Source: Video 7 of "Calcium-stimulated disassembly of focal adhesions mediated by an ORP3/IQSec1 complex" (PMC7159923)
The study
The authors work mainly with MDA-MB-231 human breast cancer cells and ask how calcium entry, the lipid transfer protein ORP3 and its partner proteins relate to focal adhesion turnover and cell migration.

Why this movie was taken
It is part of the tests of what ORP3 does to the lipid PI4P at the plasma membrane. One live cell on fibronectin-coated glass expresses GFP-P4M2X (green, a probe that binds PI4P) and mCherry-ORP3 (red, full-length ORP3). Thapsigargin (1 µM), which blocks calcium uptake into the ER and so triggers calcium influx from outside, is added 2.5 min after the start. A companion movie uses mCherry alone as control. Single merged panel, spinning disc confocal, one focal plane containing the ventral plasma membrane. The caption states one frame every 15 s for 30 min; no clock is printed, and the file's frame count does not match this exactly. Scale bar 10 µm.

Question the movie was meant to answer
Does the amount or distribution of the PI4P probe or of ORP3 change after thapsigargin, and if so when and where in the cell?

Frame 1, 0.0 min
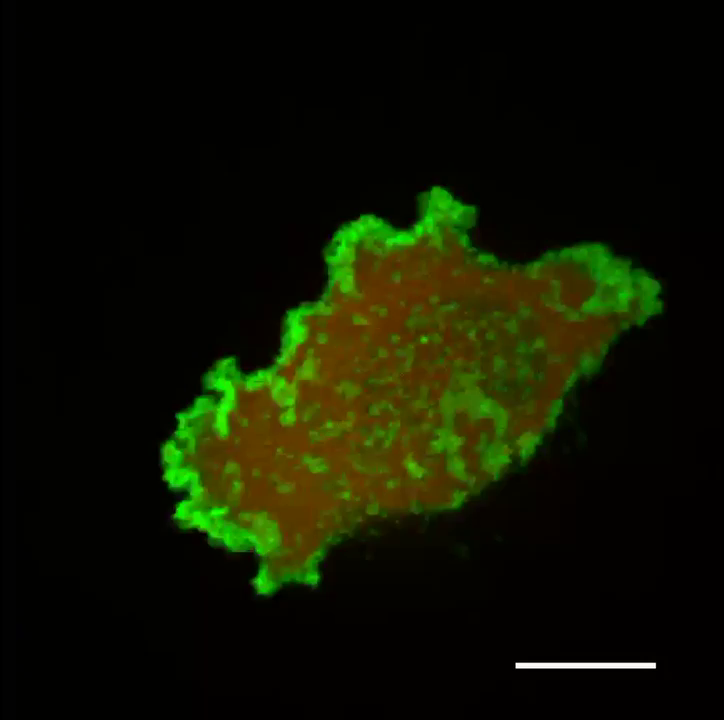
This breast cancer cell is still unstimulated: its PI4P probe is concentrated at the plasma membrane, while most ORP3 appears to be waiting in the cytosol. PI4 kinases make PI4P at the plasma membrane, where it serves as a precursor for PI(4,5)P2 and helps recruit proteins. From other work, ORP3 can bind phosphoinositides through its PH domain and the ER protein VAP through FFAT motifs, so it can bridge the ER and plasma membrane at contact sites and move lipid between them. PI4P delivered to the ER can be degraded there by Sac1.

GFP-P4M2X is strongest along the scalloped, lamella-like margins, where folded or ruffled membrane probably adds to the signal. Weaker patches and puncta across the cell body could be ventral membrane domains or PI4P-bearing endosomes, which this probe also labels. mCherry-ORP3 fills the interior diffusely, with no obvious enrichment at the edge, although strong probe signal there could mask a small membrane-bound pool.

Thapsigargin will empty the ER calcium store and open store-operated entry. The test is whether calcium influx drives ORP3 to the plasma membrane and, if so, whether the probe leaves it, as expected if ORP3 extracts PI4P.

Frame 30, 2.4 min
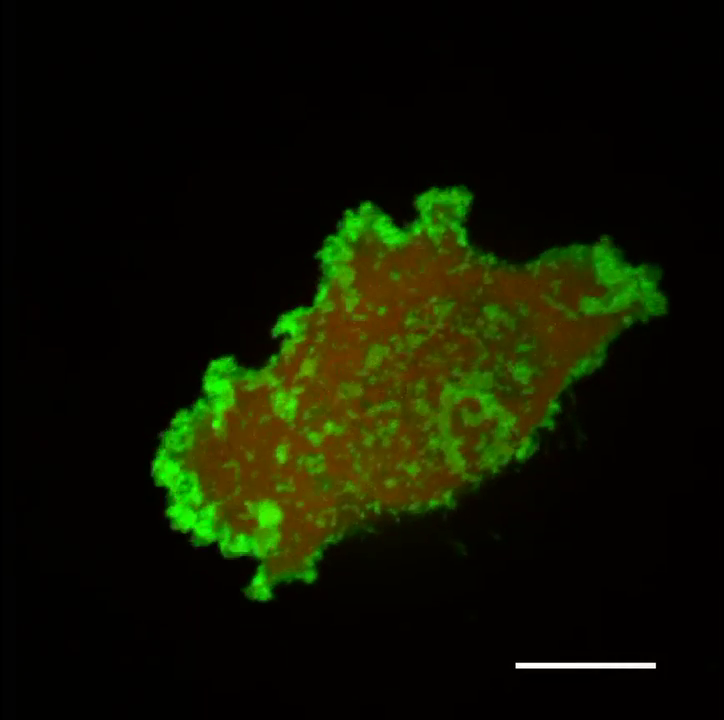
The cell is still at rest with respect to calcium, and it keeps its PI4P at the plasma membrane while actively remodelling its edge. The broad lamella and the neighbouring scalloped lobes push outward by up to about a micrometre, probably through actin-driven protrusion and ruffling, and the GFP-P4M2X rim moves with them without fading.

Just behind the lamella's margin, one patch gradually brightens and rounds up, most clearly from about 1.6 min. This is probably a ruffle folding back and stacking membrane, though local PI4P synthesis or a forming macropinosome could also do it. Many patches under the cell body persist for minutes while slowly changing shape, which favours ventral membrane domains or folds over fast-moving endosomes for those larger ones.

mCherry-ORP3 remains diffuse, with no visible recruitment to the membrane. Thapsigargin is due about now, so this frame serves as the baseline: local probe brightening and edge movement occur without it, and only a sustained, cell-wide shift should be read as a response.

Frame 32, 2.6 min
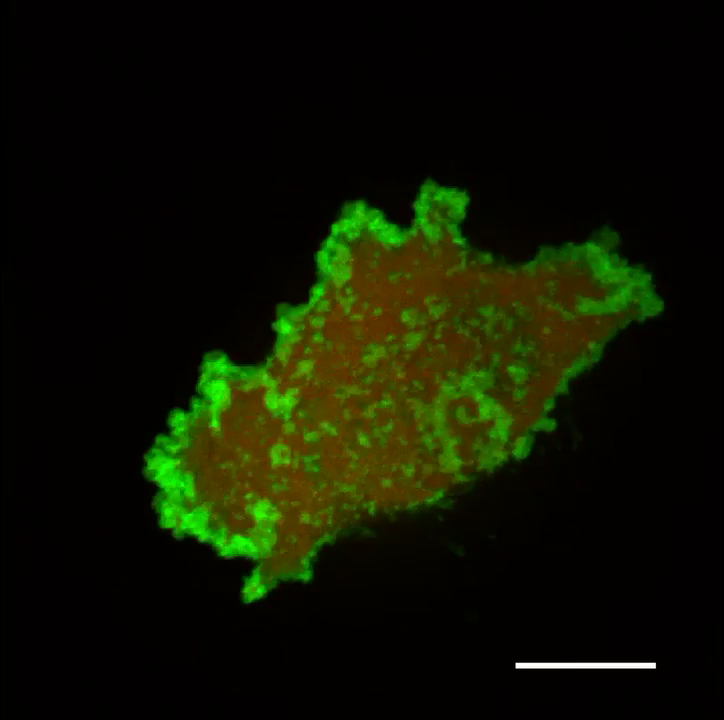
Thapsigargin has at most just reached the cell, and neither lipid nor protein responds yet: GFP-P4M2X still outlines the plasma membrane at full strength, and mCherry-ORP3 stays diffuse. That is expected, because blocked SERCA pumps only let the ER store leak out gradually, over tens of seconds to minutes in other cells, before STIM proteins can open Orai channels.

The lamella edge and upper lobes lie further out, but internal patches and the opposite margin shift in a similar direction, so part of this is probably a stage nudge at drug addition, leaving only a small true advance.

The rounded patch behind the lamella margin has already dimmed and loosened. This brief lifetime fits a ruffle folding and relaxing, although a small focus change could contribute. Smaller ventral patches rearrange within these 15 s, one opening into a ring, while larger ones persist, so the probe-bearing membrane is dynamic before any clear calcium effect.

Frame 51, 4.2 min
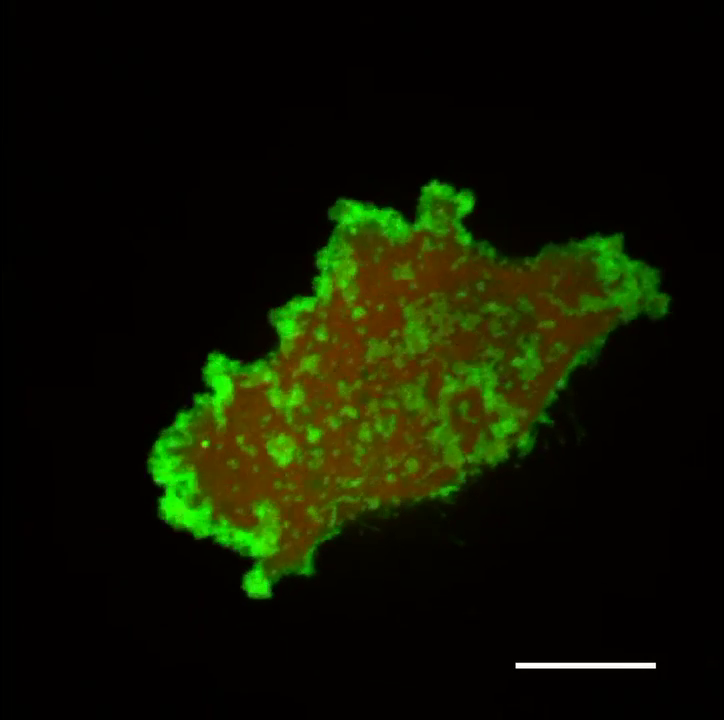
By about 1.7 min after thapsigargin, the cell has not lost PI4P probe from its plasma membrane, but its ventral membrane is reorganising. Small GFP-P4M2X patches enlarge and merge, most clearly from 3.7 min, and the ring behind the lamella fills into a broad patch. The companion cells with mCherry alone form similar patches at the same time, so this early change does not need extra ORP3, and a chance focus change is less likely. More membrane may be coming into the focal plane as the cell flattens or folds, or PI4P-rich domains may be growing.

The edge rounds locally: the lower protrusion swells into a knob, and bleb-like bulges form on other lobes. Rising calcium activating actomyosin is one possible cause, though this edge was already moving before the drug.

A bright punctum just behind the lamella from 3.1 min changes position and brightness, as an endosome or macropinosome might. ORP3 is still diffuse between the patches and shows no clear recruitment to the margin, so the expected sequence of ORP3 arrival and PI4P loss has not visibly begun.

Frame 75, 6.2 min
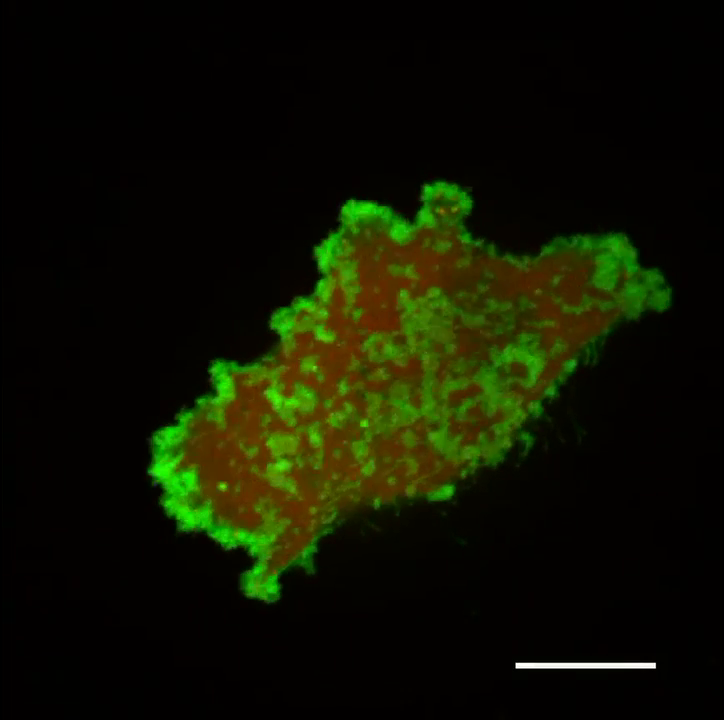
ORP3 is starting to leave its uniform cytosolic state, about 2 to 3.5 min after thapsigargin. A first small mCherry-ORP3 spot stands out inside the narrow upper lobe at about 4.4 min and is joined by a second by 4.9 min; both persist to 6.2 min, with fainter specks in the lower knob and a grainier interior. This is the timing expected if store-operated calcium entry is driving ORP3 toward ER-plasma membrane contacts, but clusters on ER or vesicles would look similar, and most ORP3 is still diffuse.

The plasma membrane keeps most of its PI4P: the GFP-P4M2X rim persists, about a tenth dimmer on average, so large-scale extraction has not begun. Ventral probe patches keep merging into broad, irregular fields, which makes a brief fold or focus flicker unlikely.

Along the long, smooth side, the cell pulls in slightly and leaves thin retraction fibres. Behind the lamella, compact round puncta move inward and come and go, consistent with endosomes or macropinosomes.

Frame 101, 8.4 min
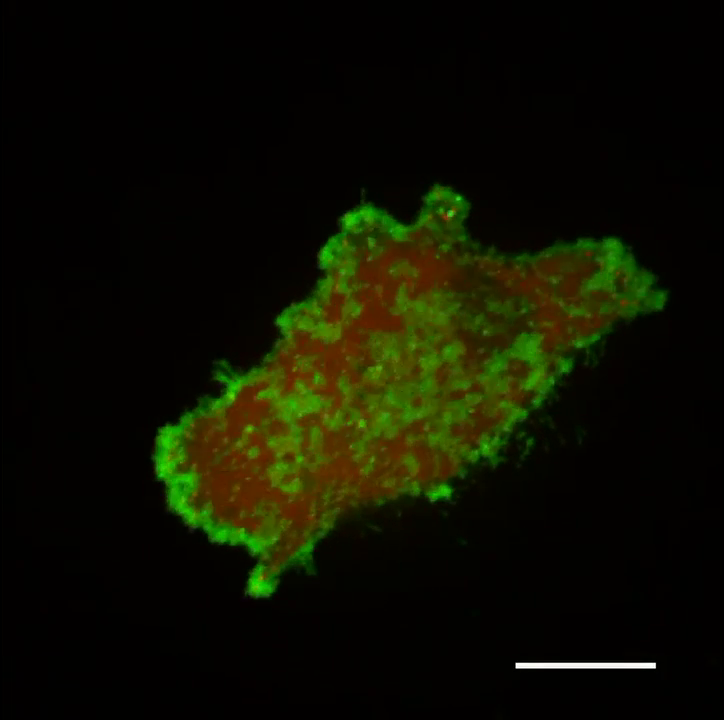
ORP3 is now gathering in more places, about 6 min after thapsigargin, and the plasma membrane is beginning to lose its probe-rich rim. mCherry-ORP3 specks appear within the lamella's margin from about 7.3 min and in the lobe at the opposite end by 8.4 min, while those in the narrow upper lobe persist. This spread to the cell periphery supports calcium-driven recruitment to ER-plasma membrane contacts, although vesicles remain possible and most ORP3 is still diffuse.

The GFP-P4M2X rim thins and loses about a fifth of its brightness, most clearly on the upper lobes. PI4P extraction by ORP3 could explain this. The rim of the mCherry-only cells stays almost steady over the same minutes, so bleaching or thapsigargin alone is a poor explanation, but loss of ruffles may contribute here: the lamella edge draws back slightly, scallops flatten, and one small lobe collapses, leaving finger-like fibres from about 7.6 min.

Ventral patches still fuse into a wide field and dim less than the rim, so any PI4P loss is not uniform. Behind the lamella, bright puncta last only a minute or so, as expected for endosomes or macropinosomes passing through focus.

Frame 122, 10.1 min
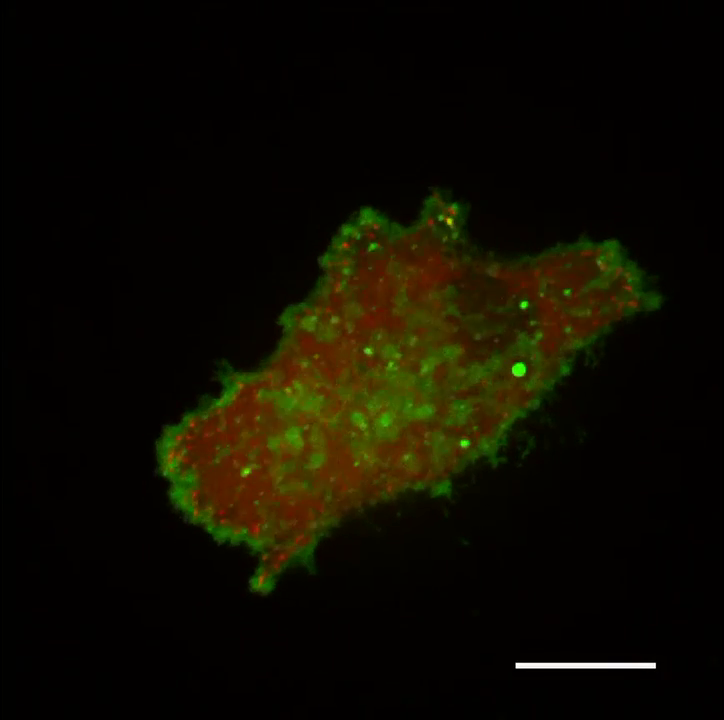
ORP3 recruitment and loss of PI4P probe from the plasma membrane now advance together, 6 to 7.5 min after thapsigargin. From about 9.0 min, mCherry-ORP3 puncta multiply just inside the lamella's rim, in the lower knob and in the lobes, and their number nearly doubles by 10.1 min. This peripheral pattern strengthens the case for ER-plasma membrane contacts, although neither ER nor membrane sites are labelled.

Over the same time, the GFP-P4M2X rim loses about a third of its remaining brightness and many ventral patches fade. The lamella outline moves little, so ruffle loss explains only part of it, and the mCherry-only cells keep their rims in this interval, which argues against bleaching. ORP3 extracting PI4P fits. Phospholipase C consuming its product, PI(4,5)P2, could also drain it, but it should be active in those control cells too if their calcium rises equally.

Some probe now gathers inside the cell: one round body near the long side, visible from 8.6 min, grows to about 1 µm, and others appear later. Freed probe may be binding endosomal PI4P, though the largest body looks filled rather than ring-like, so probe clustering is possible. Unlike earlier puncta, it persists.

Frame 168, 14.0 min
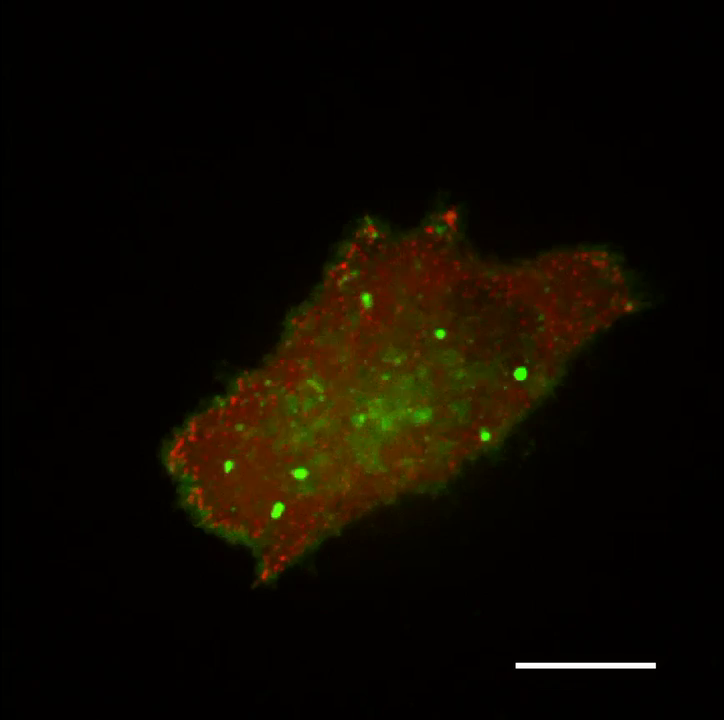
ORP3 recruitment now dominates the response, 7.5 to 11.5 min after thapsigargin, while the plasma membrane loses much of its PI4P probe. mCherry-ORP3 puncta first crowd the margins; from about 12.1 min they also dot the ventral surface, especially in the lobe opposite the lamella, and by 14.0 min some along the lamella edge join into short strings. This spread fits expanding ER-plasma membrane contacts better than an edge-specific structure.

The GFP-P4M2X rim falls by another two fifths, even where the outline barely moves. In the narrow upper lobe, a spot where probe and ORP3 overlapped becomes ORP3-dominated by 12.1 min, as local PI4P extraction would predict. In contrast, a central probe pool beside the nucleus, which shows as an oval where ORP3 is dimmer, hardly fades. Selective survival of this pool suggests internal membrane, probably including the Golgi, whose PI4P this probe can also bind; uniform bleaching would have dimmed it as well.

More bright probe bodies appear, mostly from 12.7 min, without obvious ORP3. One disappears, and the largest stays near 1 µm, so these are probably mobile endosomes or probe clusters. The lobes also retract modestly.

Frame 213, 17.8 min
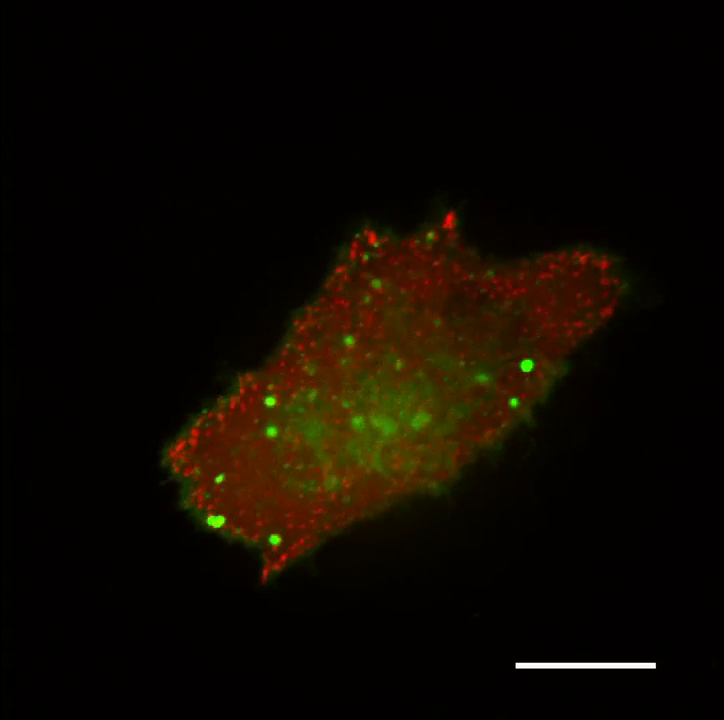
ORP3 recruitment is now sustained rather than transient, 11.5 to 15 min after thapsigargin. That fits an irreversible SERCA block, which keeps stores empty and calcium entry open. mCherry-ORP3 puncta remain at the lamella margin and become more distinct beneath the cell body and the lobe opposite the lamella (slightly better focus may help). Some diffuse ORP3 remains. The plasma membrane does not regain its PI4P probe: the rim levels off at roughly a quarter of its starting brightness, so removal probably now balances resynthesis at a low level. The opposite lobe retracts by up to about 1.6 µm, while the lamella barely moves.

The remaining bright probe is increasingly intracellular. One body behind the lamella extends a tubule up to 1.9 µm long at 14.9 min, withdraws it by 15.7 min, then sends another toward the lower margin, just as long by 16.2 min. After that one shortens, a body there, probably the same one, jumps about 3 µm in the same direction within 15 s and reaches the lower knob by 17.8 min. Tubules and directed travel favour endosomes pulled along microtubules, and weaken the earlier idea of inert probe clusters. These bodies still carry no obvious ORP3.

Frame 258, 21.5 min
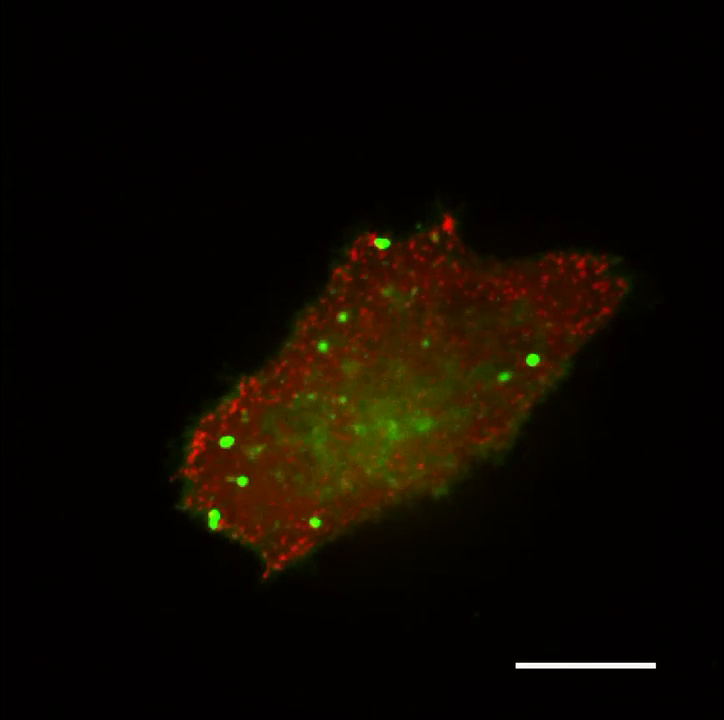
ORP3 stays clustered at a near-constant level, 15 to 19 min after thapsigargin: the number and contrast of mCherry-ORP3 puncta barely change, with at most a small further gain in the lobe opposite the lamella. Recruitment to ER-plasma membrane contacts has therefore probably reached a steady state. The GFP-P4M2X rim does not recover either, so net PI4P loss appears to be sustained.

The probe-rich bodies keep moving. Two near the lower lamella margin remain paired and rotate around each other without clearly fusing. Others meet briefly farther up, and by 21.5 min one carries a thin tail. This fits tethered or docking endosomes, but their filled look leaves other compartments possible. A body at an upper lobe's margin enlarges from about 19.9 min, next to a bright ORP3 cluster; none is clearly ORP3-rich.

The upper lamella margin pulls in slowly by about 0.7 µm up to 20.9 min, then by about as much again in the next half minute, leaving a thin strand; its ORP3 puncta move with it. Slow contraction ending in a local adhesion release is a plausible cause.

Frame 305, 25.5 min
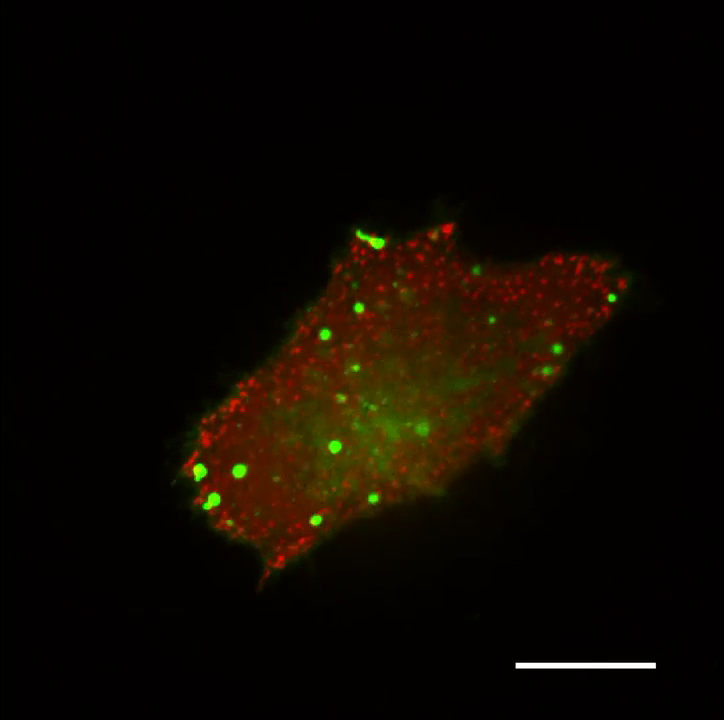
The cell has settled into its new state, 19 to 23 min after thapsigargin: ORP3 stays recruited, and the plasma membrane still recovers no visible PI4P probe. mCherry-ORP3 puncta persist along the lamella margin and across the opposite lobe. The central probe haze beside the nucleus changes little, as expected for an internal pool.

Probe-rich bodies rise from about nine to fourteen, several newly appearing near cell margins. GFP-P4M2X released from the plasma membrane may be binding remaining endosomal PI4P, though new PI4P on these compartments or movement into focus could also raise the count. Behind the lamella, bodies gather from 22.2 min and some touch, but fewer remain separate by 24.8 min; fusion or departure from focus could explain this.

The body in the upper lobe extends a tubule inward from 23.4 min, almost 2 µm long at 23.9 min, and withdraws most of it by 24.6 min. From 24.8 min it grows another along the cell margin, about 1.5 µm by 25.5 min, strengthening the case for membrane organelles. It and one body at the lamella margin now partly overlap ORP3, perhaps merely by proximity. The lower part of the lamella margin pulls in by up to about 0.8 µm, and the lower knob draws out a thin, ORP3-containing strand.

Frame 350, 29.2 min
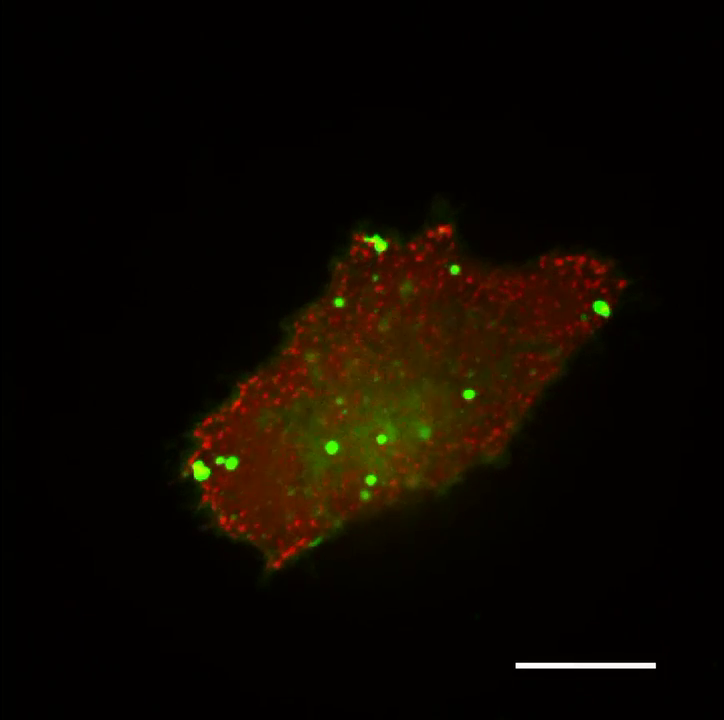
The cell holds its new state, about 23 to 27 min after thapsigargin: ORP3 stays clustered at the lamella margin and beneath the cell, and GFP-P4M2X does not return to the plasma membrane. Continued calcium entry would sustain this. The mCherry-only cells still keep bright probe at their edges and ventral membrane at this stage, which ties the loss here to the presence of extra ORP3.

The probe-rich bodies no longer increase (roughly a dozen bright ones) and now mostly rearrange. At the lamella margin, several join by 26.7 min into a lobed cluster that persists, suggesting tethering or slow fusion; its outer part overlaps ORP3 through 28.7 min. In the opposite lobe, a body absorbs a smaller neighbour between 27.8 and 28.1 min, meets a second by 28.6 min, and forms one oval about 1.5 µm long that lasts to 29.2 min. Two such joinings in a row make endosome fusion plausible, though overlap in one focal plane could mimic it.

The upper-lobe tubule lasts until 28.7 min, then shortens, so such tubules can be longer-lived than they first seemed. The lower knob withdraws its thin strand by 26.7 min.

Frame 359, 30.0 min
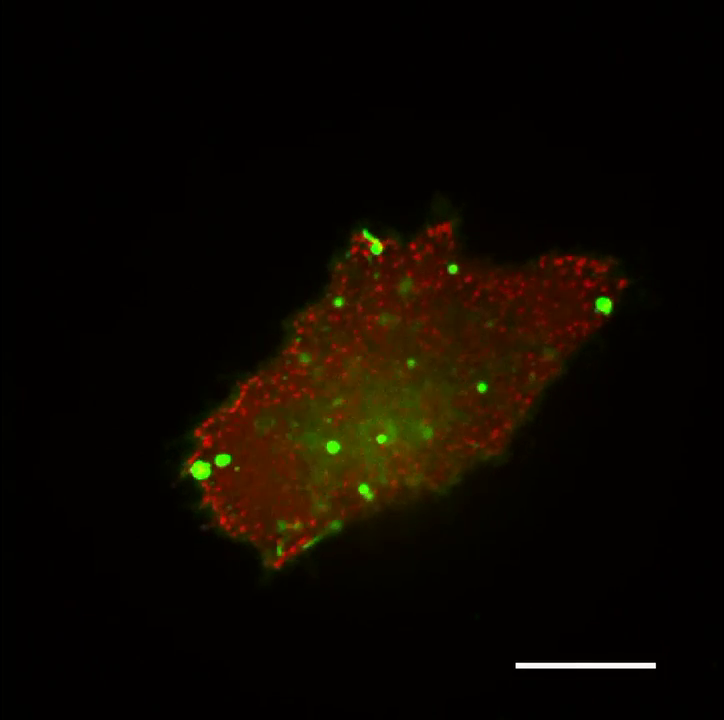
By the end, more than 27 min after thapsigargin, the cell keeps ORP3 clustered and its plasma membrane depleted of PI4P probe, while the probe-rich compartments keep merging and tubulating. In the opposite lobe, the oval body rounds into a nearly circular one, and the lobed lamella cluster also becomes rounder. Just behind it, two touching bodies become one by 29.5 min. Relaxing into spheres favours true fusion over chance overlap, and endosomes remain the likeliest identity.

Near the lower knob, a probe-bearing strand lengthens along the cell edge from about 1 to 3.7 µm by 29.6 min, then breaks into segments and patches by 30.0 min. This could be a tubular endosome or a brief membrane fold. It lies beside the ORP3 string with little overlap. The upper-lobe tubule lengthens a little again.

Overall, ORP3 recruitment and sustained probe loss go together. The mCherry-only cells receive the same drug and keep their probe, so extra ORP3 is probably needed for the loss; whether it works by lipid transfer or by competing with the probe for PI4P remains open.

